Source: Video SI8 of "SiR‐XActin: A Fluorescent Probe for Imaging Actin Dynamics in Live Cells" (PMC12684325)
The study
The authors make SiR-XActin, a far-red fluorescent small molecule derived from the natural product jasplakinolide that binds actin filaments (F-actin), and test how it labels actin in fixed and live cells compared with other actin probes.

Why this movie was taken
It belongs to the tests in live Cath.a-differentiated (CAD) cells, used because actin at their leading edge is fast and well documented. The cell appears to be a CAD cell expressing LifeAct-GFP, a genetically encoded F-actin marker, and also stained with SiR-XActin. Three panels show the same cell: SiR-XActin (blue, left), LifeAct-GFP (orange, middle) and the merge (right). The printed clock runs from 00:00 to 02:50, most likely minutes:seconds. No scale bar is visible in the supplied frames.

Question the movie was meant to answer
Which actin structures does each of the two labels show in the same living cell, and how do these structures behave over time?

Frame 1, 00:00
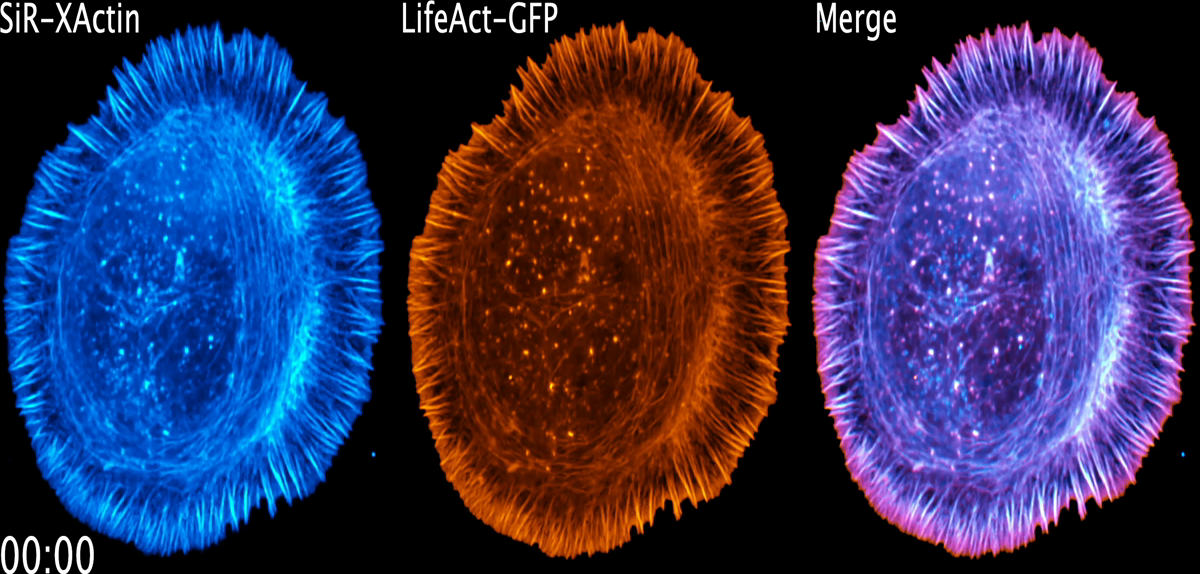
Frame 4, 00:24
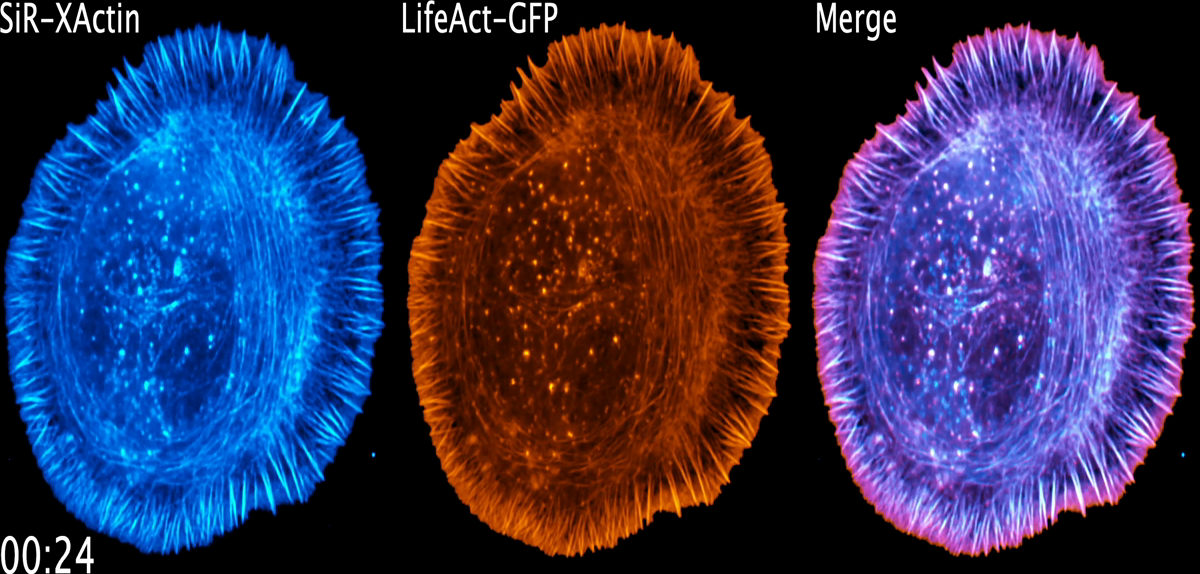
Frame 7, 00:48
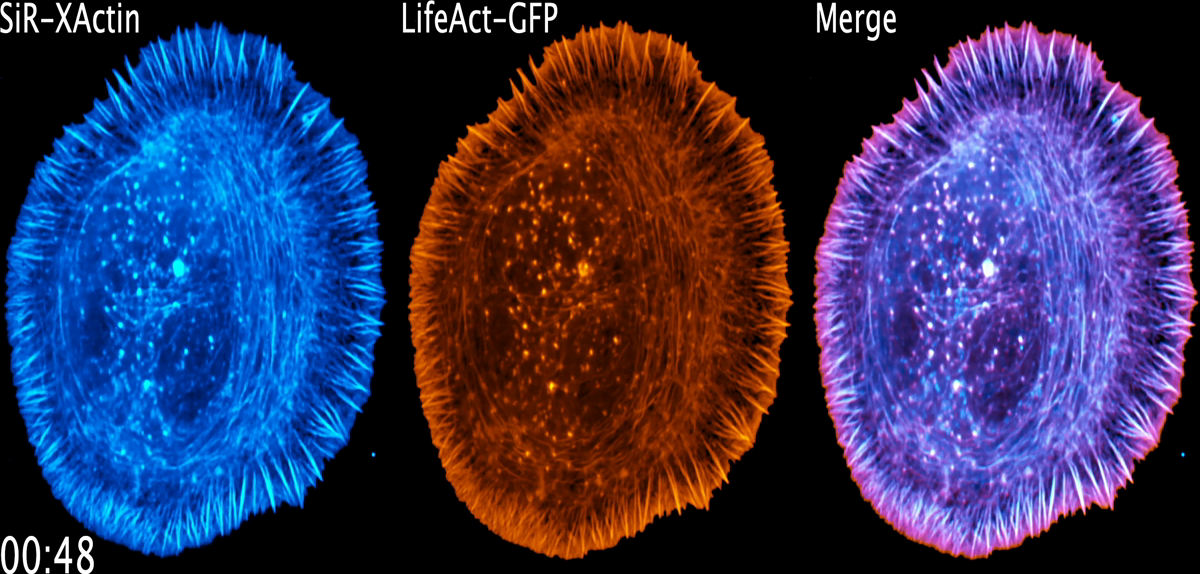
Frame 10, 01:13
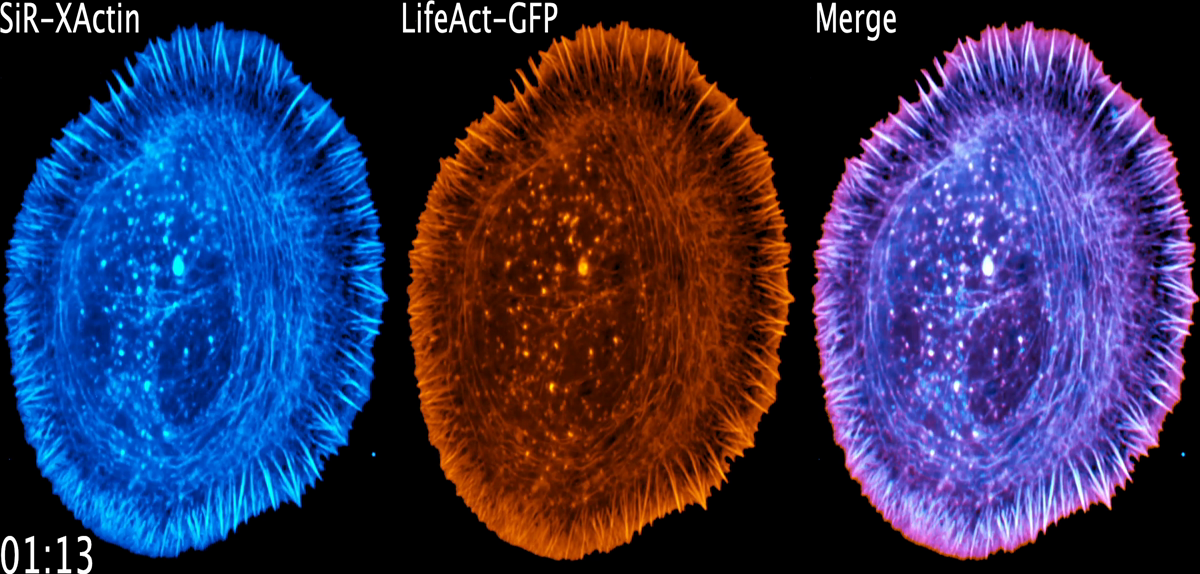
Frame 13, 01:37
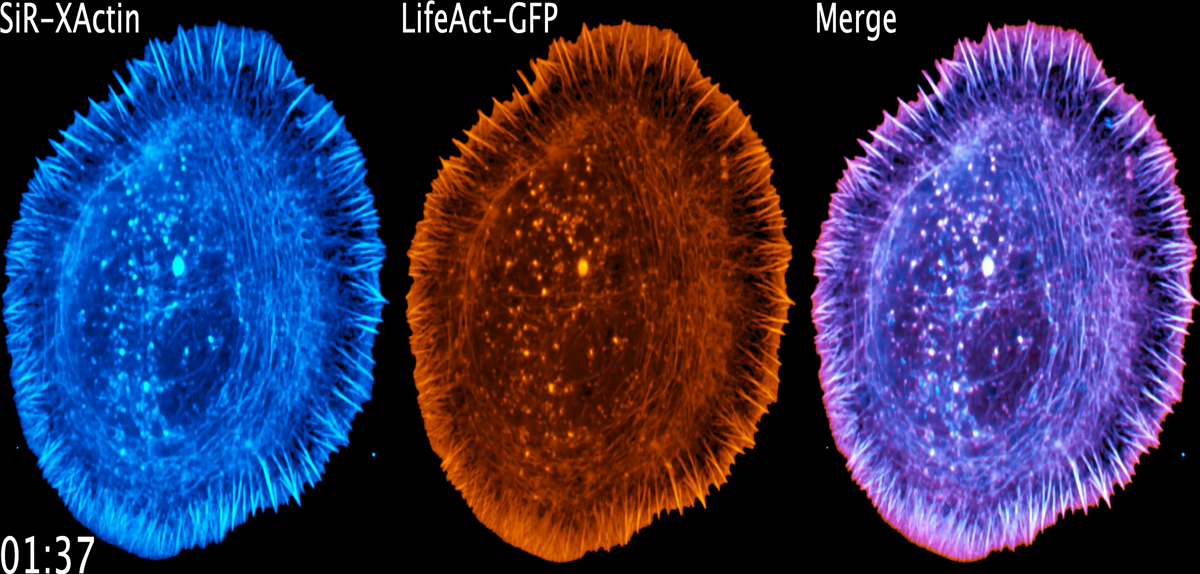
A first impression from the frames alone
Retrograde flow falls by more than half while the edge neither retracts nor, mostly, advances. In the frames, flow slows in both probes to about 40 percent of its starting speed (earlier notes) while the outline barely shifts. This limits the mechanism. Stronger coupling to the substrate at constant assembly should make the edge advance, and loss of assembly under constant myosin pull should make it retract. A matched fall suggests that polymerization pushing on a tension-limited membrane drives much of the flow, or that one upstream input (actin monomer supply, Arp2/3 activity, dye stabilization starving the monomer pool) lowers assembly and pull together. Known from other work: jasplakinolide slows flow in growth cones, but there the edge retracts. Dye and light dose remain possible causes.

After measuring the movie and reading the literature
Cell-edge actin flow slows during three-minute recordings
In all three filmed cells that could be measured, the inward flow of actin at the cell edge slowed during a three-minute recording, to about half or less of its starting speed in two cells and to about two thirds in the third, while the edge on average moved little; the cause is untested.

No control that could name the cause exists in the movies I opened: none shows LifeAct-only, unlabelled or low-light cells. What follows separates what is seen from what is untested.

In a spread CAD cell, actin is added under the membrane and the network slides inward. The first reader said this flow falls by more than half while the edge stays put. Flow does fall. After correcting the squeezed panels, late flow is 0.46-0.50 of early flow in LifeAct-GFP, and 0.38-0.52 in SiR-XActin, with 21 to 23 of 24 sectors slower. 'About half' is the safe wording: the confidence intervals reach 0.5. The SiR band nearest the edge is less reliable because I did not correct a panel offset. Longer lags agree, time reversal is close, kymographs flatten, and a debris spot shows no drift.

The edge moves by under 4 px in 18 of 24 sectors. There, flow plus edge motion, which is net assembly by definition, falls from 3.2 to 1.5 px per frame. The reader's exception fails: the creeping pole slows too, and about a quarter of its lost flow reappears as advance. Across sectors, loss of flow is weakly linked to advance (r = -0.42).

The paper's other CAD movie has two cells at one frame per second. With SiR-XActin and no GFP, flow falls to 37-40%, with a steady mean radius although single sectors move. With SPY650-FastAct it falls only to 61-68%, and the edge retracts. So 3 of 3 cells slow, and 2 of 3 by about half or more.

In the static sectors, a pure clutch or a pure loss of myosin pull at constant assembly is unlikely, since either should push the edge out. Whether pull also falls is untested. Jasplakinolide slows growth-cone flow on this time scale, and lamellipodial bead transport depends mainly on actin turnover, so the behaviour is of a known kind.

The cause is inference. Decline begins with recording after two hours in dye and, for SiR-XActin, a wash, which favours light (about 45%). Against it, 22 and 180 time points give a similar fall. A handling transient remains a serious rival.

The paper gives one averaged speed per cell and no time course; this cell's starting flow, on the figure's scale, is below every plotted cell. Equal group averages are possible if LifeAct-only cells slow too. What is left as new is practical: in these three cells flow is not steady, so its average depends on when it is taken.

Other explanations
1. Handling transient (wash, medium, temperature, end of spreading; or choosing cells when flow is fast): about 30%. For: similar fall at very different frame rates; imaging just after washout. Against: FastAct stayed in the medium, not washed out, and still slows, though less. Untested.
2. Dye stabilisation or monomer depletion without light: about 15%. For: acute jasplakinolide gives 52% flow at 3 min in growth cones. Against: 2 h pre-incubation, then wash. Untested.
3. Clutch at constant assembly: about 4% as main cause. Against: lost flow is not recovered as advance in 18 of 24 sectors. For: about a quarter is recovered at the pole, and r = -0.42 across sectors.
4. Loss of myosin pull at constant assembly: about 3%. Against: static sectors lose about 1.6 px/frame of flow and the edge advances by none of it.
5. Measurement artefact as main cause: about 3%. For: SiR panel offset and rigid-shift control only. Against: LifeAct alone shows it, as do kymographs and the separate 1 s movie.
The reader's claim that polymerisation against membrane tension drives much of the flow is compatible but untested; a common upstream fall in assembly and pull fits equally.

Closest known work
Nearest, PMC3281045 (opened): acute 500 nM jasplakinolide in Aplysia growth cones cuts flow to 52% at 3 min and 30% at 9 min with veil actin loss; the network retracts from the edge, but not when myosin II is blocked first. Same: time course, veil loss by eye. Differs: drug added acutely, network retraction.
PMC5299216 (opened): 3T3 lamellipodium beads 68 to 15 nm/s with jasplakinolide, little change with blebbistatin. Differs: beads, 30 min drug.
PMC11503488 (opened, passages only): a gentler rhodamine actin dye showed no filament shrinkage or fracture in time-lapse, compared with MaP555-Actin; SiR-type mitochondrial dye kills cells under 640 nm light. Differs: no flow measured.
PMC8718804 (abstract only): blue light affects PC3 motility. PMC2535565 (abstract only): nascent adhesions locally slow flow.
Left as new: only that flow is not steady during these probe-validation recordings (3 of 3 cells), at a nearly static edge in most of one cell.

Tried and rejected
Stage drift. Tracker bias (made unlikely, not fully excluded: a check uses rigid shifts only). Edge motion explaining the whole flow change (rejected; explains about a quarter at the pole). GFP as a necessary cause (not needed in 1 cell). Brightness as a measure of assembly or bleaching (abandoned). The first tracker run gave no output. Searches for work on dye-imaging effects on retrograde flow found no direct match, which is not proof of absence.

